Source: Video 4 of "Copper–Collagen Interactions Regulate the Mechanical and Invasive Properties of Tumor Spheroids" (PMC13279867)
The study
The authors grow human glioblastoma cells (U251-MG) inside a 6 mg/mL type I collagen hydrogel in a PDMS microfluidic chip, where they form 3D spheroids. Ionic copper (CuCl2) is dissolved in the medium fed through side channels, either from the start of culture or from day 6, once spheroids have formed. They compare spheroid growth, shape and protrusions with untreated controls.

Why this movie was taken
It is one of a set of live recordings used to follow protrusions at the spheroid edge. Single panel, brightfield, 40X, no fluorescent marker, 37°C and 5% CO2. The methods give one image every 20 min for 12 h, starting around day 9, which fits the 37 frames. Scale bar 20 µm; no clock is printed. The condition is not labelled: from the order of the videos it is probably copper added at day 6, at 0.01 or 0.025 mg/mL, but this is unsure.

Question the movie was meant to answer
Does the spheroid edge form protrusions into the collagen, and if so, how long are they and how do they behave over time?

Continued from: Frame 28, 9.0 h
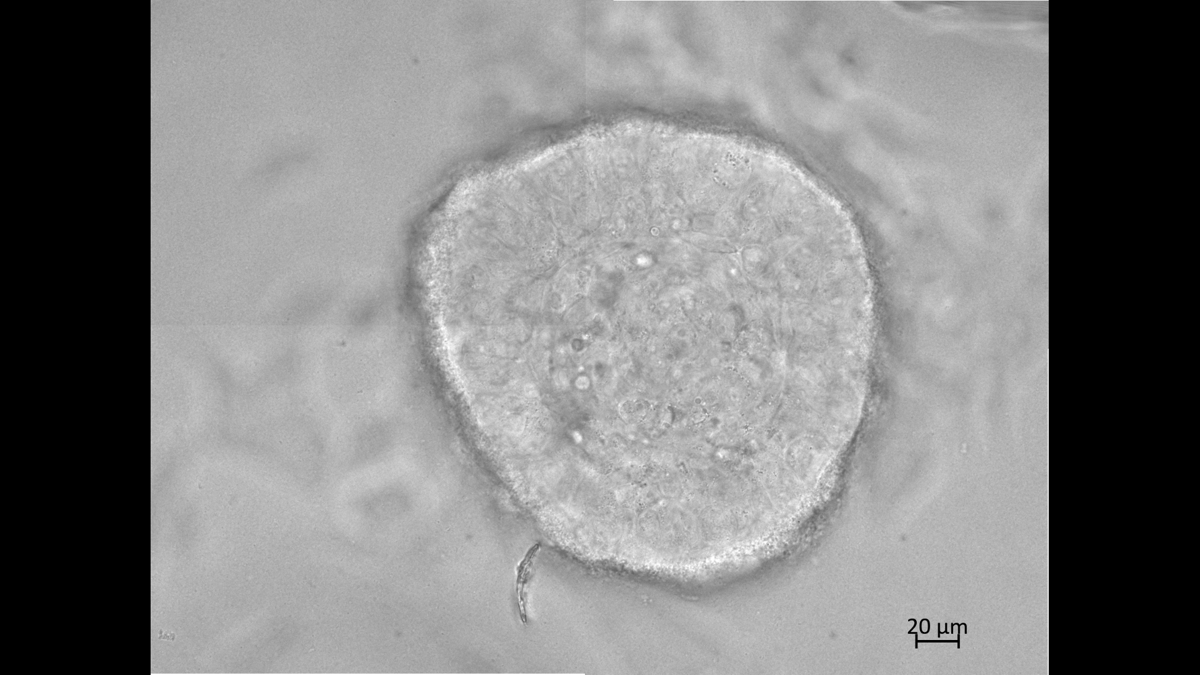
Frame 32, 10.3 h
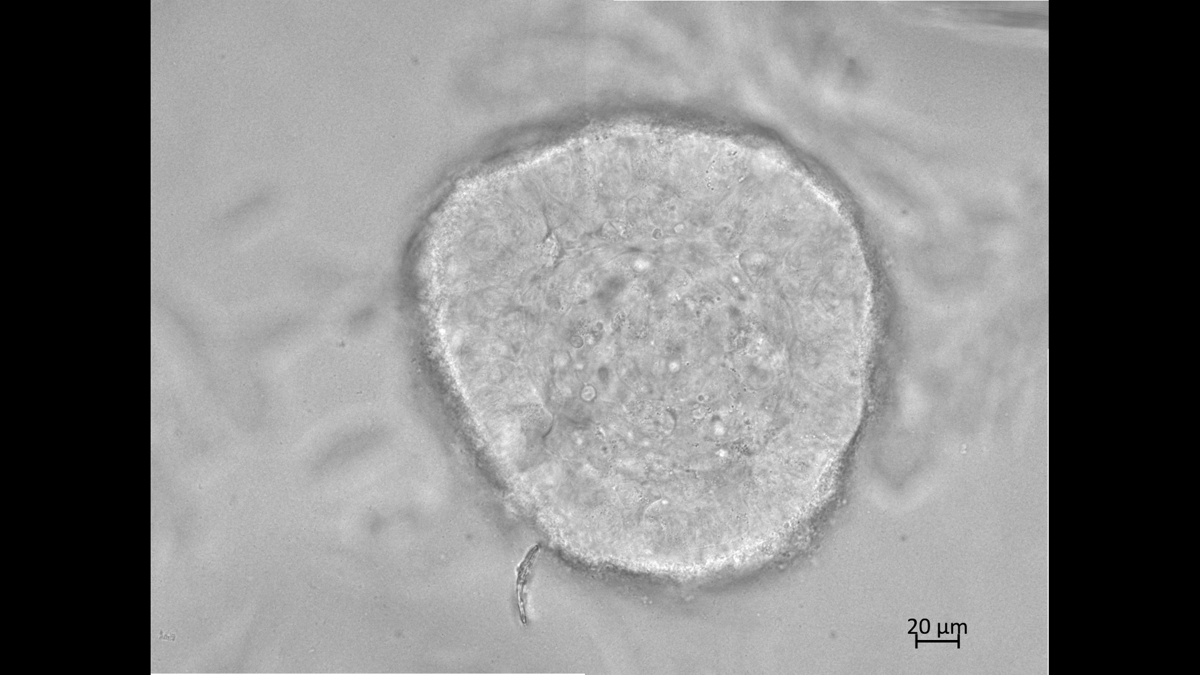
The spheroid's edge stays still while another cell outside it probably divides. The ringed body in the gel to the lower left remained single at 9.3 h, became two-lobed at 9.7 h and was two dark bodies about 19 µm apart at 10.0 h, lying side by side within the shared pale ring. By 10.3 h the ring had opened and one body had blurred into a faint arc. Division is the best reading, as this is the same order of rounding, splitting and respreading seen in earlier cells around the spheroid.

The upper-right flank has not moved by more than about 2 µm since 9.0 h, and its average position is unchanged, so I read no contraction there; its rim has blurred, which makes it look straighter. No process crosses the margin, and the spindle is unchanged. Just outside that flank, blurred parallel streaks sharpened by 9.3 h and persist, unlike the earlier ones that dispersed. They could be elongated cells, protrusions from another depth of the spheroid, or collagen drawn into line by traction; none joins the margin in focus.

Inside, a round vacuole-like body moved about 5 µm while a bright one above it moved only half as far, and a granule cluster near the upper-right edge loosened. Slow rearrangement probably continues, with refocusing contributing.

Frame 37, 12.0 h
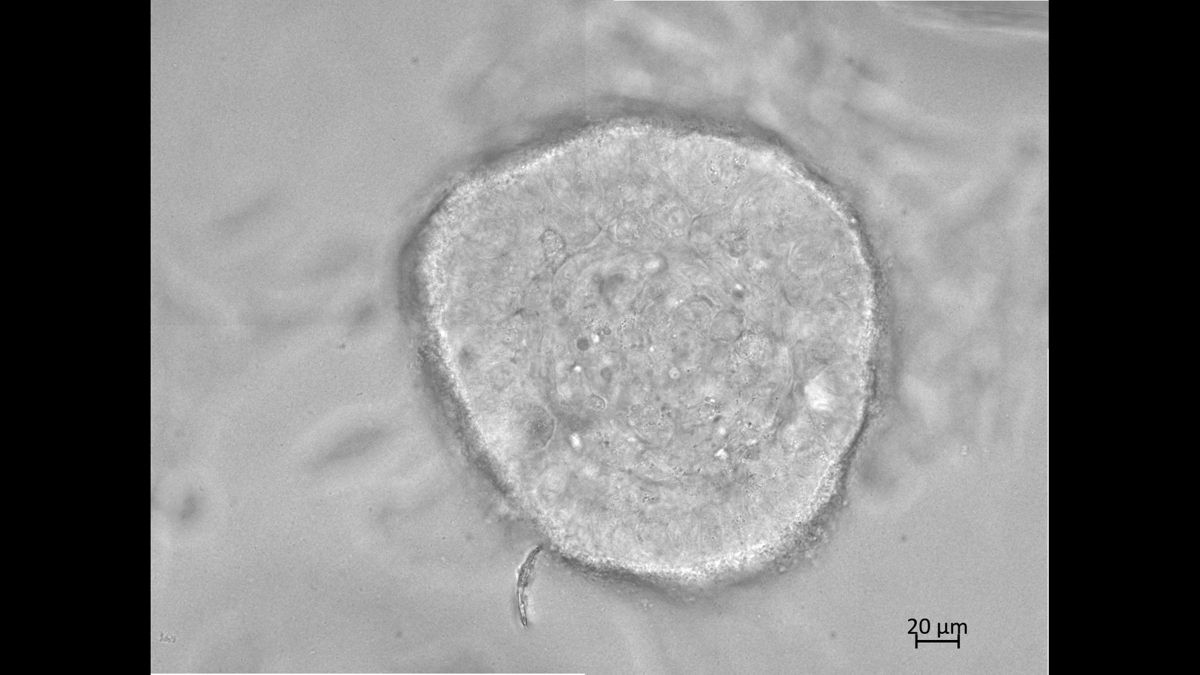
The spheroid's edge cells finish the 12 hours without sending a resolvable process into the collagen, and the spindle never moved on its own. The outline stays put to within about half a micrometre on average, with local shifts of a few micrometres, and a frilled patch a few micrometres deep on the lower left rim may be surface blebbing or focus. The parallel streaks outside the upper-right flank have softened and given way to others at a different angle, which favours motile cells over collagen held in line by traction.

The clearest new event is inside. Near the right margin, a cell or fluid-filled space became visible at 11.3 h as a pale area about 20 µm across containing a bright body, which tightened by 12.0 h to about 12 by 17 µm. Probably a cell is rounding up, for division or death; a vacuole or a change of focus is also possible, and no split is seen.

So cells around the spheroid move and probably divide, and cells within it may slowly rearrange, yet the cohesive mass does not invade in this plane. Dense collagen and cell-cell adhesion could both explain that, but without a labelled control the movie cannot attribute it to copper.

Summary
The U251 cells behave as one cohesive spheroid about 205 µm across, while cells around it, mostly out of focus, move and probably divide. Cell-cell adhesion and surface tension probably hold the mass together against dense collagen, which edge cells would have to pull apart or digest to invade. The spheroid drifted with its gel at 0–0.7 h. After that drift is removed, its margin moved only 0–2 µm in any direction by 12 h, which could be slight growth or focus. Edge activity was brief and shallow: a pale body beside the right margin at 2.3–3.3 h, and a low bulge on the upper left shoulder, clearest at 4.3–4.7 h and flattened by 5.0 h. The cornered look of the upper left and the straighter look of the upper right involve changes of about 2 µm or less, so they are not evidence of contraction. Outside, five cells rounded, became paired and respread, with pairs first seen at 1.7, 3.3, 6.3, 8.0 and 10.0 h. Inside, vacuole-like bodies shifted relative to one another, suggesting slow rearrangement.

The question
Mostly answered for this plane. No edge cell sends a resolvable, lasting protrusion into the collagen during 12 h. The in-focus candidates are the bulge at 4.3 h, a few micrometres high and gone within an hour, and the pale body, which may have been debris. The spindle, 35–40 µm long, is not counted: it keeps its shape and gap and moves only with the gel. One blurred strand met the left margin in projection at 2.3–4.0 h, about 100 µm long shrinking to 60 µm. It formed from a pair of separating bodies and parted by 4.3 h, so it was probably two cells end to end, though a protrusion at another depth is possible. The blurred streaks at 9.3–12.0 h are similarly uncertain. The same kind of imaging can show protrusions: in a sibling recording of the set (Video 5), processes tens of micrometres long cross the spheroid edge, and one extends to nearly 40 µm between 8 and 12 h. The bare edge here is therefore probably real in this plane. Because no condition is labelled, the difference cannot be assigned to copper.

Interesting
1. Outer cells appear radially elongated around a concentrically wrapped core, clearest at 9.0 and 12.0 h. This could reflect a mechanical or oxygen-related difference between layers. I am moderately sure of the pattern, but not of when it formed. Confocal stacks with actin and nuclear labels, plus a hypoxia stain, would test it.

2. The surrounding cells divide and travel beside a spheroid that does not invade. They may have escaped earlier, or may live on a chip surface or in softer gel. Their complete rounding is a weak hint of a surface: most cells on flat substrates round up to divide, whereas many cells in 3D collagen stay elongated through mitosis (PMC4872764). Division is probable in each case and motility fairly likely, but origin and depth are unknown. Nuclear-labelled 3D tracking and collagen reflection imaging would show where they came from and what they move through. If they are proliferating in every condition, a count of protrusions at the spheroid edge would miss them.

3. Vacuole-like bodies persist inside, and a pale rounded profile with a bright body appears near the right margin at 11.3–12.0 h. These could mean stress, cell death or mitosis; confidence is low because focus changes. Caspase, lysosome and histone reporters, with copper-free controls, would distinguish them.

